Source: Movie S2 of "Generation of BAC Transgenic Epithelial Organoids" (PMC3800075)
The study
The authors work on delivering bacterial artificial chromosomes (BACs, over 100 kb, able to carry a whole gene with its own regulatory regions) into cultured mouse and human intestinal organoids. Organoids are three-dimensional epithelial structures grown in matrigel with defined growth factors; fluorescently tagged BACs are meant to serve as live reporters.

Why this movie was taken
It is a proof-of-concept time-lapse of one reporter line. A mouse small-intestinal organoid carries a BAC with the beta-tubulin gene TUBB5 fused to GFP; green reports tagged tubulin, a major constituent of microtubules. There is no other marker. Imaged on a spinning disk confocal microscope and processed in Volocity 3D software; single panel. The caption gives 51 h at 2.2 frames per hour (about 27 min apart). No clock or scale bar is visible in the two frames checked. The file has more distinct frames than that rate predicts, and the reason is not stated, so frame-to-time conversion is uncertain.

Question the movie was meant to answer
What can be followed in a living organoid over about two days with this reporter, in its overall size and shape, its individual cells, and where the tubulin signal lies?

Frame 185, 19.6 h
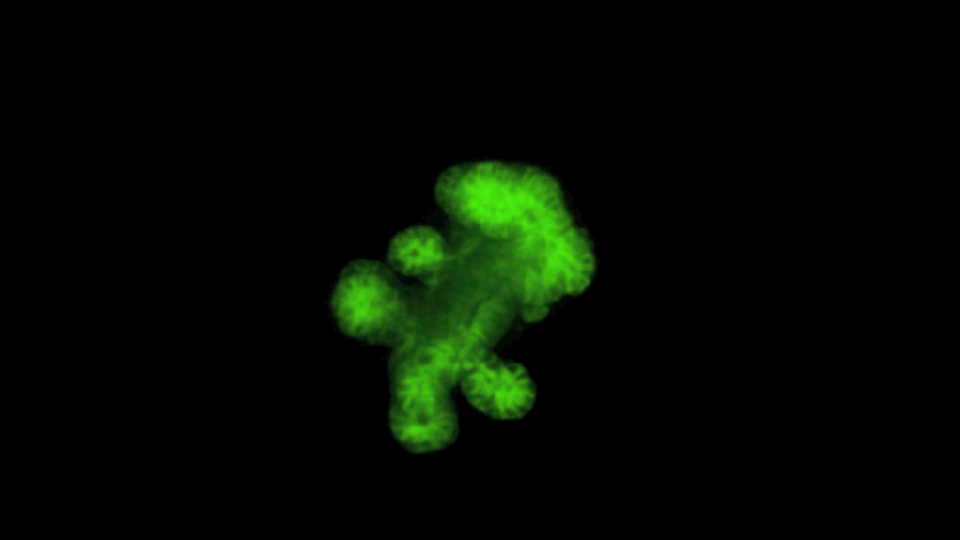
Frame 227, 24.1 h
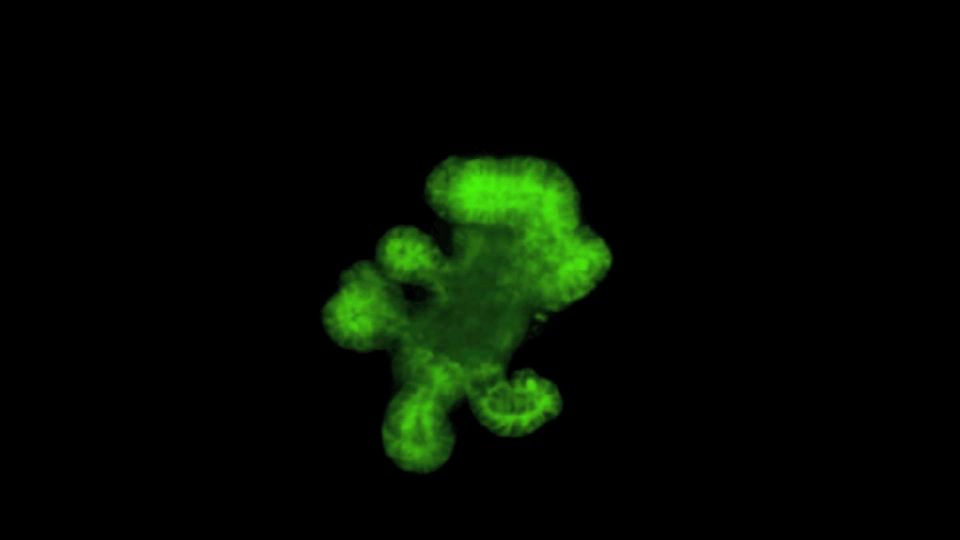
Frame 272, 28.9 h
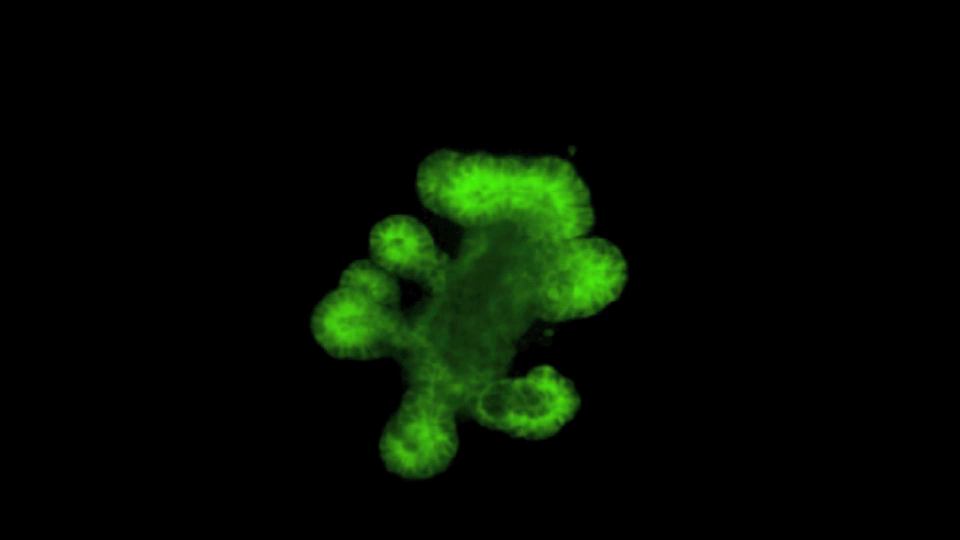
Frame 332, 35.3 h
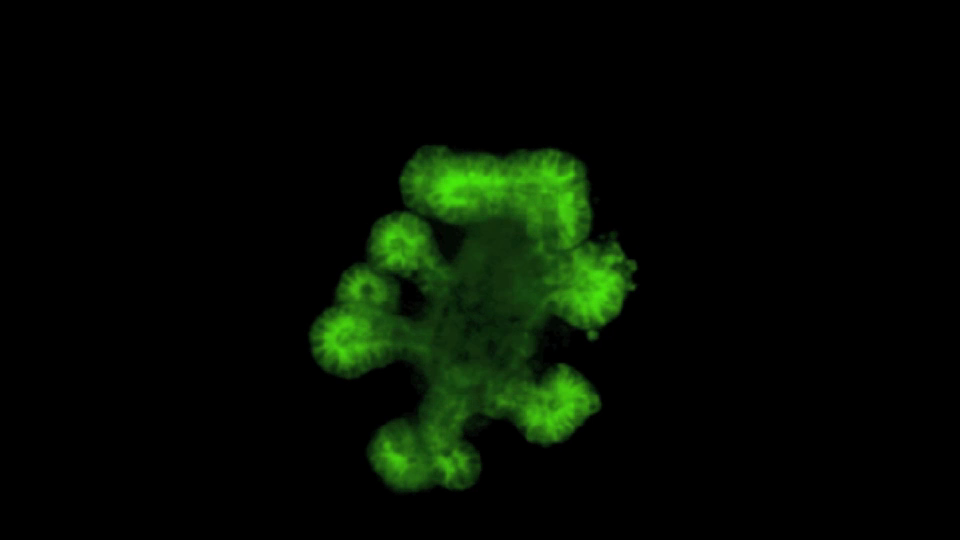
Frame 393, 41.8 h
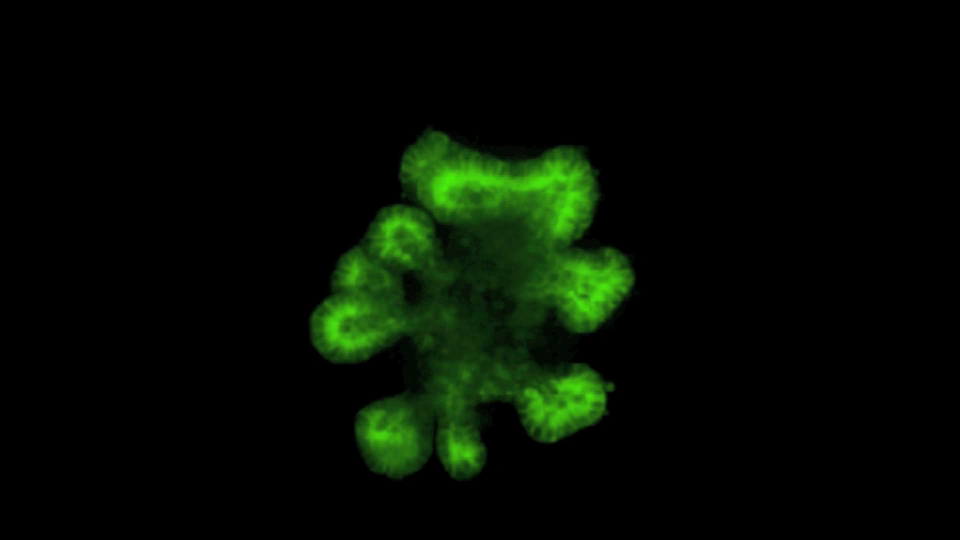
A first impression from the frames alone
A bud's fluid-filled cavity disappears within about one image interval while its tip keeps its outline. Seen: the arm has a wide cavity and a thin-rimmed neck chamber at 27.6-29.1 h. The chamber is still visible at 30.5 h. By 32.0 h the tip is compact with a faint neck, and the notes place the loss between two successive images near 30.7 h. The other buds keep their appearance across that step. Known: intestinal organoid lumens are pressurised by fluid transport and can drain. Inference: the arm's lumen may drain suddenly into the body, for example when a narrow neck opens, and the stretched wall recoils. A local tilt of the arm is the main rival.

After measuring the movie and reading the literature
A gut organoid arm abruptly stops looking hollow
In one of seven arms of a mouse gut organoid, a hollow space that had opened over about ten hours is gone between two pictures about 27 minutes apart, while the tip's outline hardly changes; whether the space emptied or was only hidden from view cannot be decided from this movie.

The test that would settle the cause, lumen volume in the z-stacks, cannot be run here. What can be said is that one of seven arms of one organoid abruptly stops looking hollow.

The file repeats each real image four or five times, giving about 112-114 images, in line with the caption. The cavity appears from about image 44, widens over some ten hours, and is lost between images 67 and 68, frames 288 to 292, about 27 min apart. This is the largest interior brightening in the movie: 1,394 px, against at most 397 px in the other six lobes. The cavity minimum rises from about 61 to 111 while tip area falls 3% and the tip end stays put. It was not wholly sudden: bright material collects between the chambers during the preceding hour and a slit persists.

Emptying is slightly favoured. The outer rim pattern survives the step; none of 210 far-apart image pairs matches as well, so the arm did not roll far. Outward growth pauses and then resumes. Slow opening with quick loss suits inflation and release.

Several measurements do not help, or count against it. The visible cavity was 4-13% of tip area, yet the tip shrank only 3%. Deeper bands match less well across the step. Neck retreat and slow tip growth also occur without any event. The rest of the organoid did not enlarge faster than before, so drainage into the body has no support. A small tilt or depth shift would retain the rim and the outline: before the step the tip resembles a mid-section, afterwards a surface view, and the reconstruction's depth limits are not given. I put emptying near 50% and change of view near 40%. Fluid, pressure and an opening neck are untested.

No clear repeat was found in two other movies. S1 has one bud whose open hole closes, but with the same ambiguity, and a larger change occurs elsewhere in it. S3 shows whole-body shrinkage, with no bud-only event seen in the frames viewed.

All three figures were viewed. Fig. 3B includes hollow and compact views of the arm without comment; the text does not mention lumen loss. The nearest paper opened reports crypt openings closing within 20 min alongside lumen loss across whole intestinal organoids; sudden whole-organoid collapse is known in other tissues. Two likely closer papers could not be opened. What may be new is confinement to one bud, on a single event.

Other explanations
1. Change of view, about 40%: the arm shifts or tilts slightly in depth, or the stack or rendering stops cutting it, so a roof covers a lumen that is still open. For: movies are 3D reconstructions; before the step the tip resembles a mid-section, after it an en-face surface; a thick crypt roof should veil the lumen in a full projection; area changes by only 3%; the S1 hole is black to background. Against: the rim pattern is retained, which excludes a large roll but NOT a depth shift or small tilt; no step of this size in the other 6 lobes.
2. Filling by shed or rearranging cells, or wall folding, about 8%. For: arc and blobs in images 65-67. Against: they are small and transient.
3. File artefact, about 2%. For: compression block edges at images 57-58. Against: the jump is local and persists.
4. Leak to the outside instead of into the body: a sub-form of the best explanation, not separable. The absence of extra body swelling gives no support to drainage into the body, but a small volume could go unseen.

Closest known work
Nearest opened: PMC11999871 (passages). Mouse intestinal organoids; lumen volume falls 20-80% in normal budding and crypt openings close abruptly within 20 min. Same: tissue, abruptness, lumen volume linked to crypt shape. Differs: whole-organoid lumen and the bulged-to-budded transition. Left as new: loss of the cavity in one already protruding bud.
PMC7903752 (opened at passages): pancreas and cholangiocarcinoma organoids inflate then suddenly collapse at 30 min sampling, modelled as rupture. Same: slow rise, sudden loss. Differs: tissue and whole-organoid scale.
PMC9388485 (opened at passages): light-sheet intestinal organoids; no bud-lumen collapse in the passages returned.
PMC12238380 (search result only, not opened): lumen fusion in other systems.
PMC8419000 and PMC7611697: likely nearer, but not in the open collection, so the novelty judgement is limited.

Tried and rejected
Enclosed-lumen area by hole filling failed in both movies; fixed-box dark-pixel counts were used. Optical flow is confounded at the event step. The chamber minimum search is invalid when no chamber is present, so only images 60-67 are used. Neck-edge retreat and tip stall are not specific to the event. Rim matching was tested against far-apart pairs; it distinguishes the outermost band best, and 8 of 26 other adjacent steps match less well than the event step. Body swelling as a sign of drainage was tested with a projected-area proxy: no excess. The first S1 crop missed the bud, redone.

